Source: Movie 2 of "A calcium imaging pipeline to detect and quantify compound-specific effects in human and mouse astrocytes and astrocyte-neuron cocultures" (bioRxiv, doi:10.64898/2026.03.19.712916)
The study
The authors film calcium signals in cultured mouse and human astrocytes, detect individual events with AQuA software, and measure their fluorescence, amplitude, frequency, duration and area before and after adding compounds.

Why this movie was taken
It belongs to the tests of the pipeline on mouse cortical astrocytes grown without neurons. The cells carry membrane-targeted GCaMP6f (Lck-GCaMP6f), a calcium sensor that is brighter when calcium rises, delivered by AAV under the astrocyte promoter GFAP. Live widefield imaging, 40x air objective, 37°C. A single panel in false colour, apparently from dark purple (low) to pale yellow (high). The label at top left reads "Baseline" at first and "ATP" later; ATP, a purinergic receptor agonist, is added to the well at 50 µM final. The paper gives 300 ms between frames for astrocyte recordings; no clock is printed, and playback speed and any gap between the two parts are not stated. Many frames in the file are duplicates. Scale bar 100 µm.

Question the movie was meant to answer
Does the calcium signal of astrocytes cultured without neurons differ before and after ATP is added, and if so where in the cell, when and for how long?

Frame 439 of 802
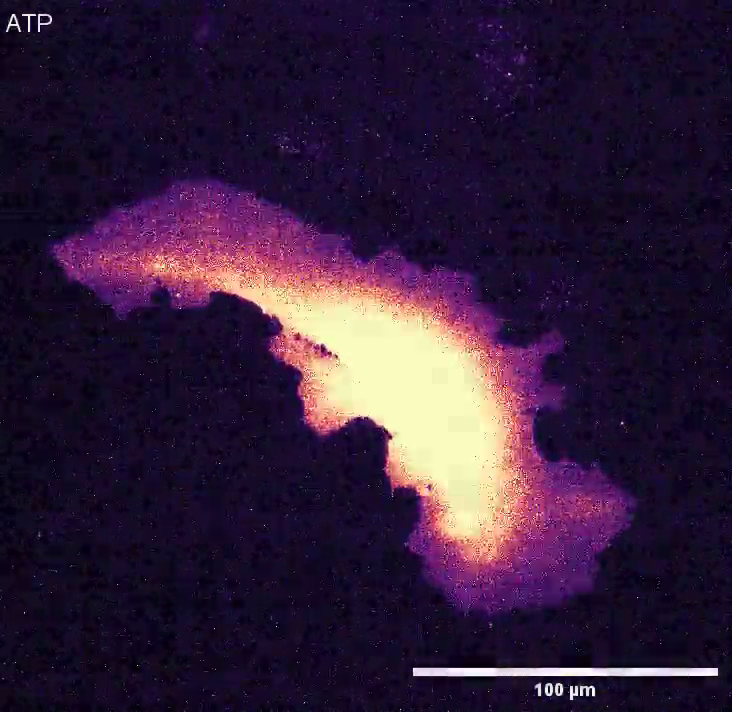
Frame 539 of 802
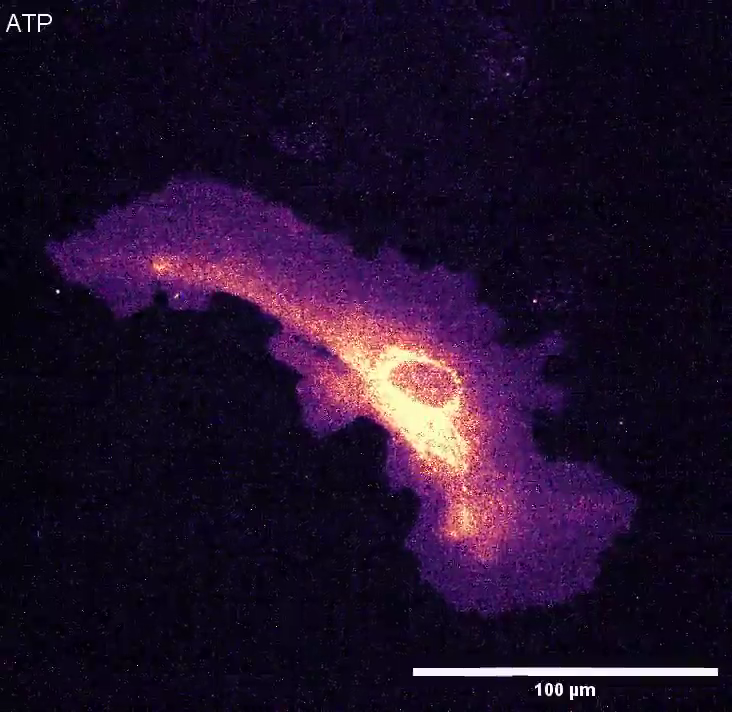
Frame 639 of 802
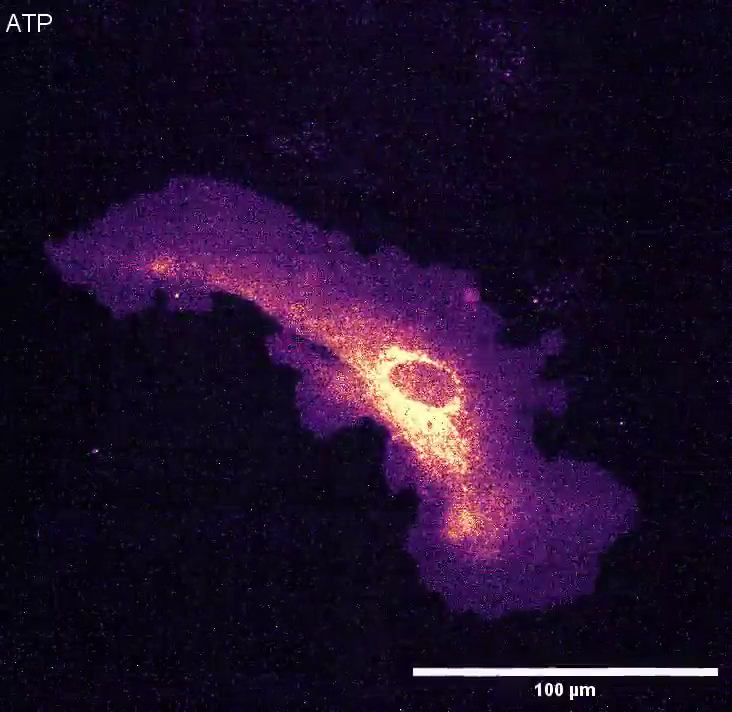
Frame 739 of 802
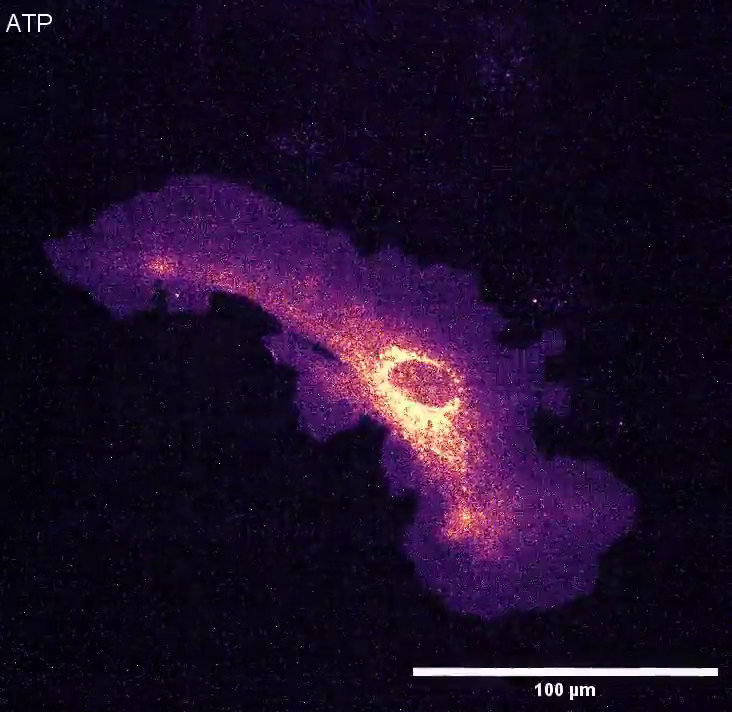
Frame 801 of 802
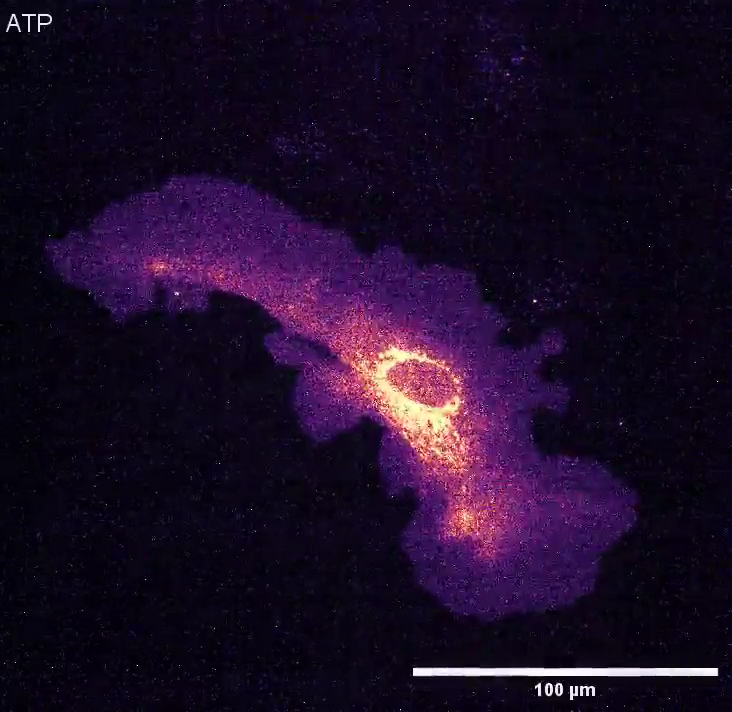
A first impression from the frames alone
Territory firing stays silent after ATP far longer than in any baseline pause. Seen: after the cell-wide rise at 427, the notes and sampled frames show no territory wave through 801, about 360 file frames. Only a tiny margin spot flickers. At baseline, clusters returned about every 60-75 file frames, so several expected clusters are missing. This weakens the earlier reading that an ordinary pause could explain the quiet. Known: receptor desensitisation, IP3-receptor inactivation and partly empty ER can each suppress repeats. Inference: ATP, or the disturbance of adding it, suppressed the process behind spontaneous firing. Raised perinuclear signal does not prevent detection in the lamellae, which returned to near baseline.

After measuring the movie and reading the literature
After ATP, an astrocyte's spontaneous calcium waves stop
In the one mouse astrocyte filmed here, 18 large local calcium waves occurred before ATP and none from about 46 frames after its ATP-triggered cell-wide rise until the recording ended; why they stopped is untested.

No vehicle-only recording exists for this cell, so whether ATP itself causes the silence cannot be tested here. The silence is seen in one cell of one.

Before ATP this astrocyte is divided into territories that fire separately. The left lamella launches a wave about every 77 file frames, the right lobe about every 86, and a right flank sheet fires in between. Over the baseline 18 large events visit 85% of the cell. After the cell-wide rise at frame 427 they stop. From frame 473, when the evoked signal has decayed enough to measure, to the end, none of that size occurs, and active area is under 1%. Baseline windows of equal length held 14-15. One left flank sheet fires too rarely for its silence to mean much.

For large lamella waves this is not a failure to see. Brightness there is not lower than before, the cell has not moved, and baseline waves added at a tenth of normal size are mostly recovered. A small margin spot does flicker. Near the nucleus the signal stays raised and partly clipped, and counts at the lowest thresholds do not fall, so weak events there are not excluded.

A flank event still occurs in the ATP segment before the rise. In mouse coculture, large events in regions back at rest fall from 100 to 1. Adding Tau leaves 60 of 74, though its brightest events fall from 44 to 27. Human iAstrocytes keep firing after ATP and ioAstrocytes fall partly. So 1 of 3 other ATP movies repeats the loss clearly. Left-tip waves shrink during baseline, so run-down has some support. Suppression by ATP is the likelier reading, not a demonstrated one; store emptying, IP3-receptor inactivation and receptor desensitisation are all compatible.

The paper analyses the first 30 s and reports increased frequency. It remarks that the cell-wide event did not recur; the passages read say nothing of lost spontaneous firing. Fig. 2B traces become smooth after ATP and coculture rasters thin out late, but all three monoculture rasters show later events.

The effect is known in kind: in awake mice, Gq-DREADD activation gives a brief rise, then complete suppression of astrocyte calcium events (PMC7968927), while a slice study found sustained increases (PMC8451082). What is left is an endogenous agonist, one cell and tens of seconds. The deciding tests are to count events after 30 s in the 12 existing pairs, split by area, and to add vehicle, longer recovery and re-challenge.

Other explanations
(1) Effect of adding fluid, not ATP (about 15%). For: no vehicle control; volume rises by a third to two thirds. Against: flank event at 403-405 in the ATP segment, though the moment of addition is not marked; Tau leaves most large events (74 to 60), but in a different sensor, culture and frame interval, and its >20-unit count falls 44 to 27.

(2) Run-down from time or light (about 8%). For: before/after order is fixed; left-tip peaks fall during baseline. Against: peak dF/F of whole-cell events stays near 4-5 to frame 369, gaps do not lengthen, and the stop is abrupt.

(3) Ordinary long pause (about 5%). For: one cell, short record, and one slow sheet has pauses near this length. Against: no wave in about 328 clean frames against longest gaps of 98 (left) and 125 (right); about 4 waves expected in each.

(4) Detection loss (about 3% for lamellae; open for small events near the nucleus). Against: lamella brightness kept, shift at most 0.2 px, added waves recovered. For: low-threshold counts do not fall.

(5) ATP breakdown to adenosine, or cell damage (about 4%). Cell shape is intact; untested.

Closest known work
PMC7968927 (opened; eLife 2021) is nearest: in awake mice, Gq-DREADD activation of cortical astrocytes first raises calcium events for 5-10 min, then 'a complete suppression of all Ca2+ activity'. Same: Gq stimulus, brief rise, then loss of spontaneous events. Different: designer receptor, in vivo, up to hours, population counts. Left as new: an endogenous agonist, one cultured cell, tens of seconds, with separate territories resolved.

PMC8451082 (opened): in slices Gq-DREADD raises event counts through 35 min of CNO; opposite outcome.

PMC3187810 (opened): bladder myofibroblasts, 100 uM ATP; later peaks smaller than the first, activity continues; other cell type.

PMC5601250 (opened by keyword only, no match): ATP acts through P2Y in human foetal astrocytes (abstract); later silence not found.

PMC8021869 (abstract only): noradrenaline and store-operated entry in olfactory bulb astrocytes; release plus entry, not silence.

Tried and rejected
Absolute thresholds of 5-8 units: no fall after ATP (20 to 79; 18 to 16); judged noise on the bright centre, but it limits the claim to large waves. Active-block counts without a size limit: dominated by slow drift. Bleaching, focus or drift: rejected for the lamellae. Margin spot as noise: rejected; it is real, so the cell is not wholly inactive. 'All territories': narrowed, because one flank sheet fires too rarely. Silence as general to monocultures: rejected because of Fig. 2E. Movie 6 as a clean repeat: rejected because its plateau and clipping inflate the baseline. My earlier statement that baseline waves do not weaken was wrong for the left tip and is withdrawn.

